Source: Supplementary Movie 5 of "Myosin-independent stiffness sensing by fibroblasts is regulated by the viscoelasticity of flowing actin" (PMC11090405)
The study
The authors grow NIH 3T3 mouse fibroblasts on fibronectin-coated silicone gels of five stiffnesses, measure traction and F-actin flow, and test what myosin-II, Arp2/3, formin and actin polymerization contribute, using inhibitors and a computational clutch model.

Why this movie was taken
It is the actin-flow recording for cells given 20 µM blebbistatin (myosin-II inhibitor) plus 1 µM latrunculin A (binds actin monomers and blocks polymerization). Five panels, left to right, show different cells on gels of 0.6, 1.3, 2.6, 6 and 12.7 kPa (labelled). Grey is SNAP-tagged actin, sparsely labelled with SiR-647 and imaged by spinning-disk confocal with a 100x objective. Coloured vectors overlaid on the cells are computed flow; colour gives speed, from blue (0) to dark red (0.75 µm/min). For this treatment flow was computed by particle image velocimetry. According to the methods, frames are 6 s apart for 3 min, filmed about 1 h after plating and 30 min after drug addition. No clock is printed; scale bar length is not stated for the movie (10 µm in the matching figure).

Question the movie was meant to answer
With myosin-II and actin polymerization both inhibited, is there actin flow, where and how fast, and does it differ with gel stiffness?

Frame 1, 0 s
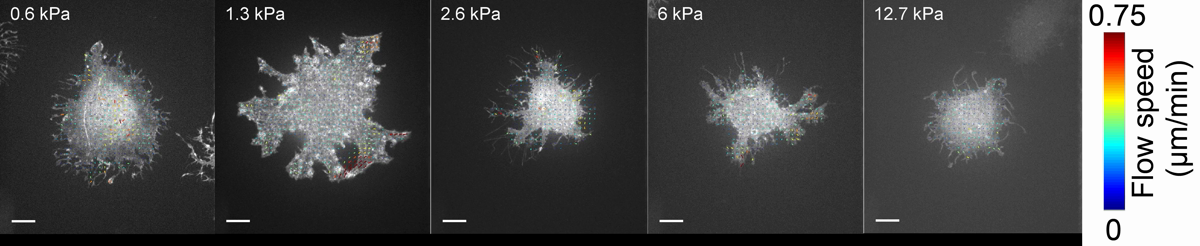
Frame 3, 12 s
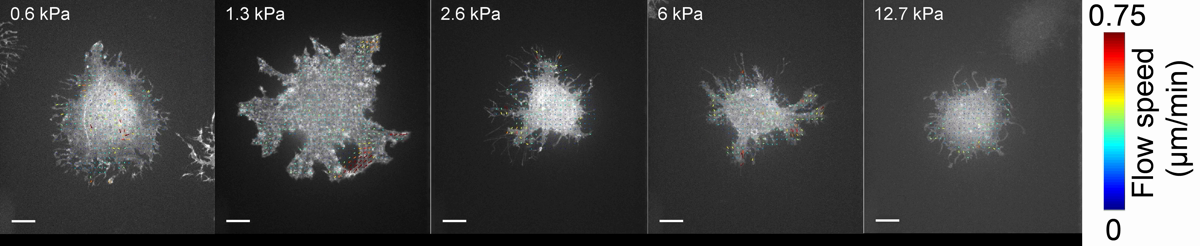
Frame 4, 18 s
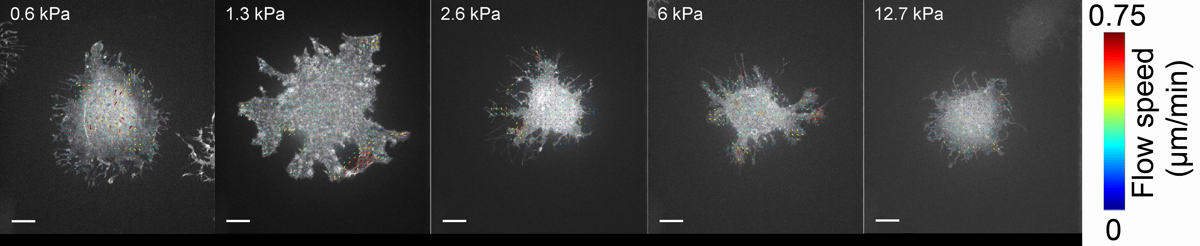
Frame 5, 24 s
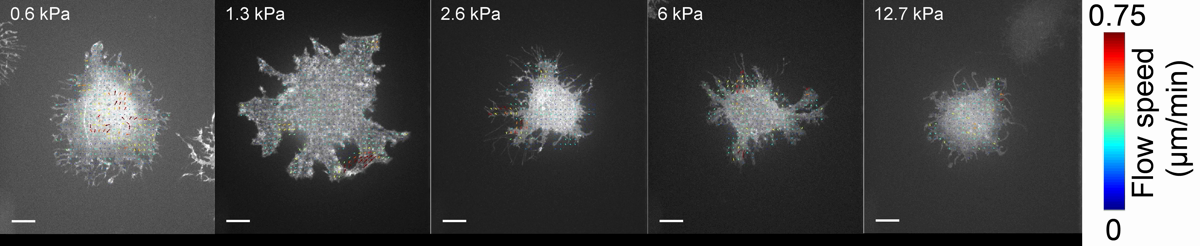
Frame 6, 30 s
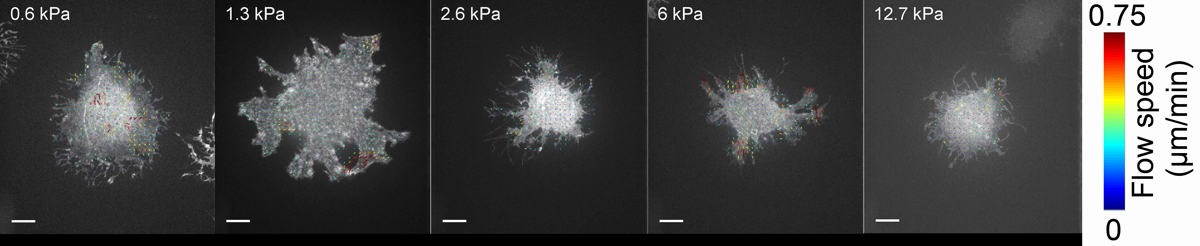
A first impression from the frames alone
An anchored actin rim retracts at nearly 2 µm/min with myosin-II and polymerization inhibited, then stops abruptly. Seen: the rim's middle moves inward about 2.2 µm in 66 s (taking the bar as 10 µm), changes from bowed out to slightly concave between two fixed ends, then gains only about 0.2 µm more by 84 s. The rate is nearly steady, rising slightly rather than decaying, until shortly before the stop. Inference: one elastic recoil should slow gradually. Steady motion followed by arrest fits adhesions peeling in sequence under constant tension, a slack cable being drawn taut to its balance curvature, or residual motor activity. The actin-poor gap beside it could be a thin membrane sheet or a true opening bounded by an actin cable, and these would place the tension differently.

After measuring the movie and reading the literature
A drugged fibroblast's edge pulls from bulging to hollow
In one of five mouse fibroblasts treated with drugs meant to block both the myosin motor and new actin growth, a free stretch of the cell edge slid inward about 2 µm in just over a minute and went from bulging to hollow, slowing at different times along its length; what pulled it was not tested.

What drove this movement could not be tested: the movie has no adhesion, membrane or gel marker, no cut and no second inhibitor, and the event was seen once.

What is seen is clear. In 1 of 5 fibroblasts given blebbistatin and latrunculin A, on a 1.3 kPa gel, a bright actin strip closing the lower lobe beside an actin-poor gap slides inward about 2 µm in just over a minute while its neighbours and the rest of the cell stay put. Three edge thresholds agree, and the bright ridge itself moves about 2 µm. The strip starts bowed out and ends concave. It also narrows and loses more signal than the cell body, so some disassembly or thinning accompanies the motion.

The first reader's kinetics need correcting. Mid-rim speed is 1.7-2.2 µm/min and roughly steady, but there is no single abrupt stop. The rim average falls from about 1.6 to 0.2 µm/min over some 40 s. Over the left two thirds, arrest comes progressively later, from about 54-64 s to about 83 s; the right end breaks that order, at 68-70 s, so this is not a clean wave. Most places keep creeping. A full stop fits worse than an exponential at two places, and at one the exponential ties with linear motion followed by creep. The fast vectors fade gradually. A faint strut remains at the old edge.

I think a tensed free edge lost support and was pulled taut between two fixed tips, about even odds. Peeling and simple straightening cannot be told apart. Residual myosin is a serious rival, because the paper itself cites 80-90% inhibition at this dose. A single recoil is disfavoured at mid-rim but its onset is missing. Whether the gap is a hole or a thin sheet is undecided.

Nothing matching appeared in the other 4 LatA-BBS cells or in 20 cells of four other movies, most viewed at only four frames. An untreated cell's broad edge moved further, so retraction itself is ordinary.

In what I read, the paper does not report the event. It gives uniform flow near 0.115 µm/min, and its figure crops this cell above the moving lobe. Fig. 2 and the later figures were not opened.

Lamellar retraction under actin inhibitors is known, as are concave arcs without myosin IIA and viscoelastic bundle recoil. Motor-independent contraction in nanotubes is abolished by latrunculin. What is left is one time course under an unusual drug pair.

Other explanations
1. Residual myosin-II pulls the rim, about 25%, untested. For: the source paper cites 80-90% ATPase down-regulation at 20 µM blebbistatin; phospho-myosin stays on thin fibres at stable edges in 20% of cytochalasin-D cells (PMC12386929). Against: only indirect; the paper argues from traction averages that residual myosin contributes little.
2. Actin disassembly (LatA, cofilin) shortens and thins the rim, about 12% as main cause. For: extra signal loss and narrowing. Against: the ridge moves about 2 µm.
3. One passive viscoelastic recoil, about 8%. For: exponential ties or nearly ties linear-creep in some bins; onset unseen. Against: mid-rim at x346-350 fits clearly worse, and the rim-mean rate does not fall during the first 48 s.
4. Artefact (drift, bleaching-shifted threshold, overlay, gel motion), about 5%. Against: fixed neighbours, three thresholds agree, ridge moves. Gel motion not excluded, as no beads are shown.
Gap as hole or thin sheet: cannot tell. It is 8-15 grey levels above near background, against 3-8 in an open notch, but surrounded by more cell haze.

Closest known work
Nearest: PMC12386929 (opened, passages). 3T3 and other cells: micromolar latrunculin B or cytochalasin D shrinks or retracts lamellae; residual edge fibres and small peripheral adhesions can remain. Same: edge retraction under actin inhibitors. Differs: no blebbistatin-plus-latrunculin and no rim kinetics in the passages read. Left as new: only the time course and curvature reversal of one rim under the drug pair.
PMC8391736 (opened, passages): U2OS concave actin arcs without NM IIA; line against surface tension. Same: end shape. Differs: NM IIB remains, no time course like this.
PMC4559901 (opened, passages): laser-cut stress fibres recoil as a Kelvin-Voigt cable. Differs: cut fibres.
PMC13578904 (opened, first part): actin contraction in axonal nanotubes persists in blebbistatin, attributed to cofilin, but latrunculin A abolishes it. Differs: opposite latrunculin result.
PMC3396643 (opened, passages): 100 µM blebbistatin alone causes severe retraction in REF52 fibroblasts; concave arcs form after washout.
PMC5490010 (abstract only): actomyosin cable around transcellular tunnels.

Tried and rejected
Chord-normal edge tracking: oblique normals made some late arrests geometric; replaced by column tracking. Half-maximum tracking at x340-344 failed when the spike entered, and the x328-334 track jumped. Automatic retraction survey: flicker artefacts (808 and 1289 µm² 'lost') and spike collapses, so not used for rates. A clean left-to-right wave along the whole rim: rejected, as the right end breaks earlier than its neighbour. A strict linear-then-full-stop: rejected, as creep is needed. Gap brightness as membrane test: inconclusive. Coloured-pixel counts: a coarse proxy, as colour saturates at 0.75 µm/min.

